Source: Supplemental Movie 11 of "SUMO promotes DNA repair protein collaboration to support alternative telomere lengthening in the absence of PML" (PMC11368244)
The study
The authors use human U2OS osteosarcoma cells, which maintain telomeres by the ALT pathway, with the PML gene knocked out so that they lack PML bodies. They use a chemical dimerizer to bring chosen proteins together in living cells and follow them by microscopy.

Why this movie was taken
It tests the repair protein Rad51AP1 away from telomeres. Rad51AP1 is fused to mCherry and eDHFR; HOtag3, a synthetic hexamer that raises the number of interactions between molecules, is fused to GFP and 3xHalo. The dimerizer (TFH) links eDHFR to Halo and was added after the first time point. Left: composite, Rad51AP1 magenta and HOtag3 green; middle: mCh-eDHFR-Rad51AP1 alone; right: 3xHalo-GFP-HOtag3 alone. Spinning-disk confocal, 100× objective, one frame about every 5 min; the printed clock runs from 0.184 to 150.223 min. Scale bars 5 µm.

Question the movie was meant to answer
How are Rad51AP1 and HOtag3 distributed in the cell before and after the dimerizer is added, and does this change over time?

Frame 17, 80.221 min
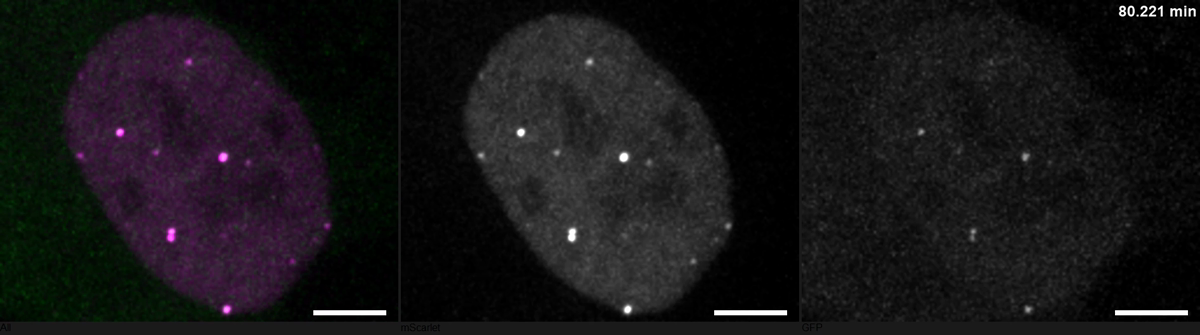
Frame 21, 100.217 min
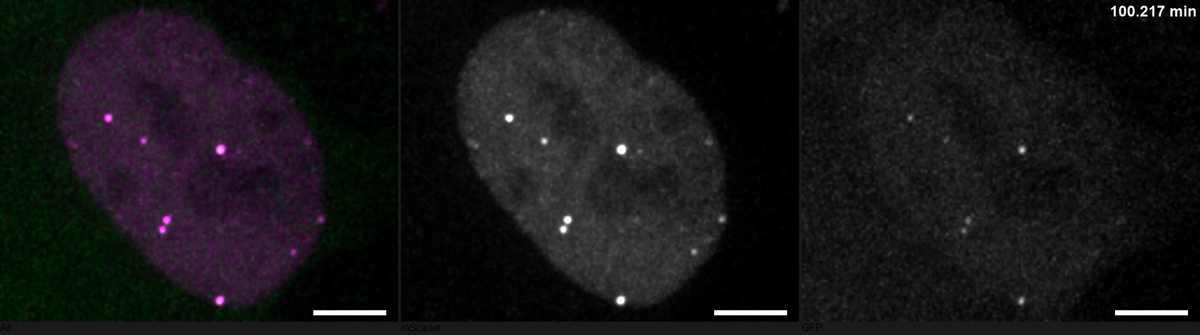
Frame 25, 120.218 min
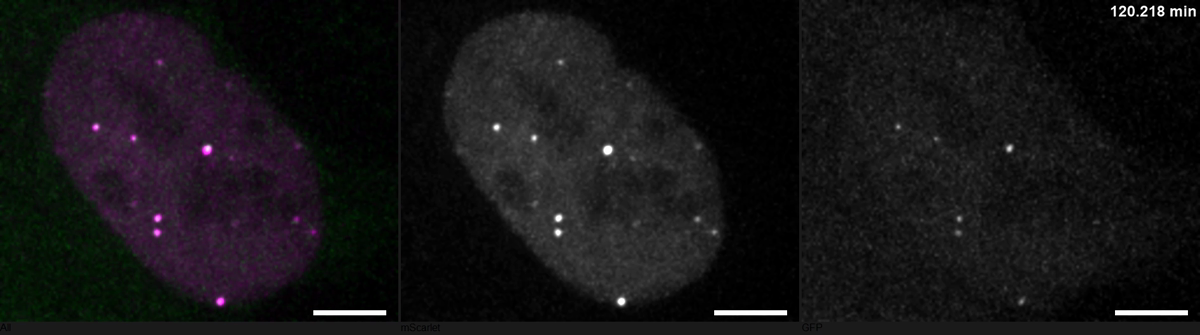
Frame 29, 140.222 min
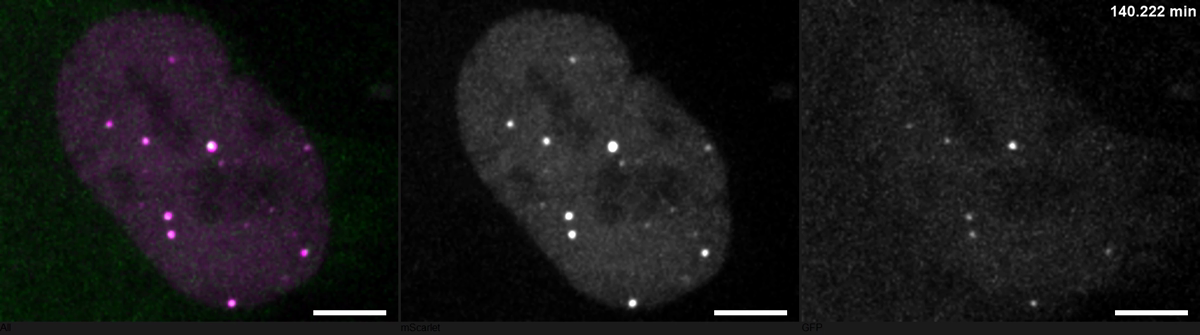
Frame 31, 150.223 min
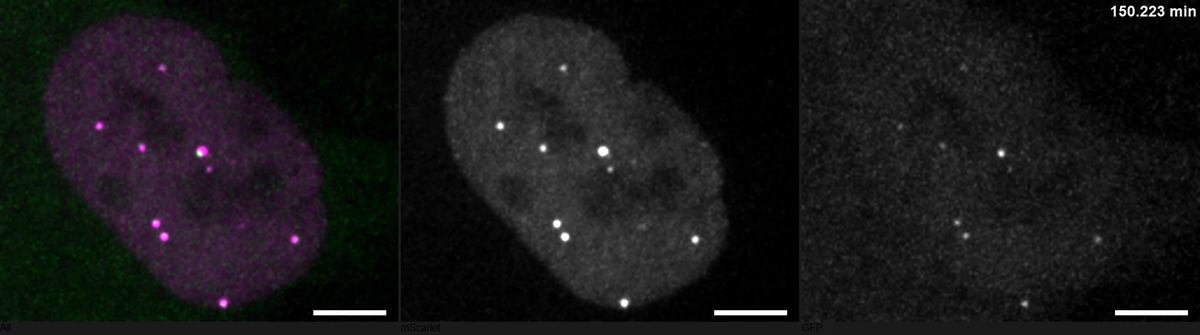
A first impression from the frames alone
An inner Rad51AP1 focus appears to travel several micrometres along the nuclear edge, and the two foci are then replaced by one. Frames: from about 75 to 100 min the inner and rim foci hold fairly constant positions relative to the persistent focus at the nuclear pole. At 105 min the inner focus is displaced toward that pole. At 110, 115 and 120 min it is found successively further the other way, roughly 4 µm by eye over 15 min, while the rim focus barely moves. At 125 min one brighter focus lies near the rim site, with about the summed brightness of the two. The notes called this focus mobile but did not describe the ordered path leading to the merger. Established: long-range directional telomere movement and clustering, dependent on RAD51 and HOP2, is reported in ALT cells. Inference: a Rad51AP1-loaded end may be making a homology-search run and synapsing without PML bodies. Different foci entering the plane in turn remains the main rival.

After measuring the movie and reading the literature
A still repair focus darts, then apparently merges
In one cancer-cell nucleus, one of about eight bright spots of the repair protein Rad51AP1 stayed still for half an hour, then jumped 2-3 micrometres at a time along the nuclear edge and apparently fused with a neighbour, and the resulting single spot made two more such jumps; why is unknown.

The event is one focus of about eight bright ones, in one nucleus, with no recurrence in the two other movies measured. What it needs for a cause, fast z-stacks, telomere, RAD51 and envelope markers, and inhibitors, is not available, so the mechanism is untested.

What is seen: after registering the nucleus on five other foci, the inner Rad51AP1 focus moves only 0.19-0.35 µm per frame from 70 to 100 min. It then jumps 2.6 µm towards the nuclear pole, rests for one frame, moves back 1.8 µm to about its old position and 2.3 µm beyond. In those frames the landmarks moved at most 0.47 µm and the rim focus at most 0.66 µm, so this is not rotation or drift. The old site falls to background as the new one fills.

At 125 min two foci are replaced by one, with about 1.24 times their mean summed signal, a clipped lower limit, lasting six frames. HOtag3 signal is also higher. Against coalescence, an unpaired focus brightened from 5557 to 9206 in the same frames, so brightness does not settle it. The single focus then moved 2.0 µm and 3.2 µm in opposite directions. Later steps are insecure: two landmarks also show steps above 1 µm at 145 min.

What is inferred: one moving object (about 0.75) that coalesced (about 0.65). Faint spots near some stops and five-minute sampling leave different foci lighting in turn at about one in five. The first jump away from the partner and the continued motion after joining do not favour a homology-search run ending in synapsis, but do not exclude it. The nuclear edge seems to round out as the motion starts; this was viewed, not measured.

Elsewhere: Movie 8 had no step above 1.74 µm in 825, at only 45% sensitivity; Movie 10 none above 1.05 µm in 450, at 81%.

The paper shows this cell in Fig. S9B, which I opened; its 120 min panel appears to show the single focus, with no path or merger marked, and the passages read do not describe it. Fig. 5 was not viewed. The nearest opened outside paper reports microtubule-dependent break mobility with MSD about 0.3 µm² at 10 min in mouse cells, smaller than these jumps. Cho et al. 2014, the likely closest ALT precedent, could not be opened. What remains new is the switch from still to mobile, the reversals along the edge, and motion after joining: a new case of a known kind.

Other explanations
1. Different foci lighting or entering the plane in turn (about 0.22). For: faint spots near the frame-22 and frame-25 sites; the movie is not explicitly stated to be a projection. Against: one bright inner focus per frame; persistent landmarks; 8 µm z-stacks and maximum projections are in the Methods.
2. Rotation, drift or deformation alone (about 0.05). Against: landmarks <=0.47 µm and rim focus <=0.66 µm over frames 21-25.
3. One focus dissolves and the other brightens by loading (about 0.3). For: M brightened 5557 -> 9206 without a partner. Against: two foci become one in one interval with signal at least conserved.
4. Identity swap at 24->25: needs 2.30 and 1.58 µm against 2.28 and 0.66 µm; not excluded, and mobility remains.
5. Homology-directed run and synapsis (about 0.15): no telomere or RAD51 marker, reversals before and after.
6. Saturation, bleaching, splice: saturation only understates the merged brightness; global dimming of frame 25 slightly exaggerates the step.

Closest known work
Nearest opened besides the source: PMC12174318 (passages): 53BP1 foci in Brca1-deleted mouse cells, microtubule-dependent mobility, MSD about 0.3 µm² and cumulative distance about 2.4 µm at 10 min, linked to envelope invaginations. Same: mobile repair foci, nuclear edge deformation. Different: here single 5-min displacements of 2-3 µm in one focus of a dimerizer-loaded Rad51AP1 cell.
PMC11368244 (source, opened): same cell; condensates, and fusion boxed for Rad52 and BLM; no burst of motion in the passages read.
PMC6814596 (opened): telomere clustering in ALT; no motion data.
Cho et al. 2014 (Cell): recalled as directional ALT telomere movement and synapsis; could not be opened, so a lead only, and the likely closest precedent.
Abstract openings only: PMC7000754 (yeast Rad52 droplets fuse with help of microtubule filaments), PMC13751303 (microtubule forces, nuclear shape fluctuations and break mobility), PMC11325199 (replication centres on nuclear actin), PMC8064153 (SUN1 tethering restrains ALT bodies).
Left as new: the still-to-mobile switch, reversal along the edge and continued motion after an apparent merger, in one focus.

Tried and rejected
Rotation or drift as the whole cause. Saturation as cause of the brightness step. A simple one-way directed search. First Movie 8 matching set aside as insensitive in dense foci and replaced by a brightness-aware test with a partner-removal control. A check returned nothing and is not used; a check returned only the montage and its numbers were recomputed in a check. My earlier wording that the other bright spots stayed put is narrowed: it holds for frames 21-25, but B and P show >1 µm residual steps at 29->30.

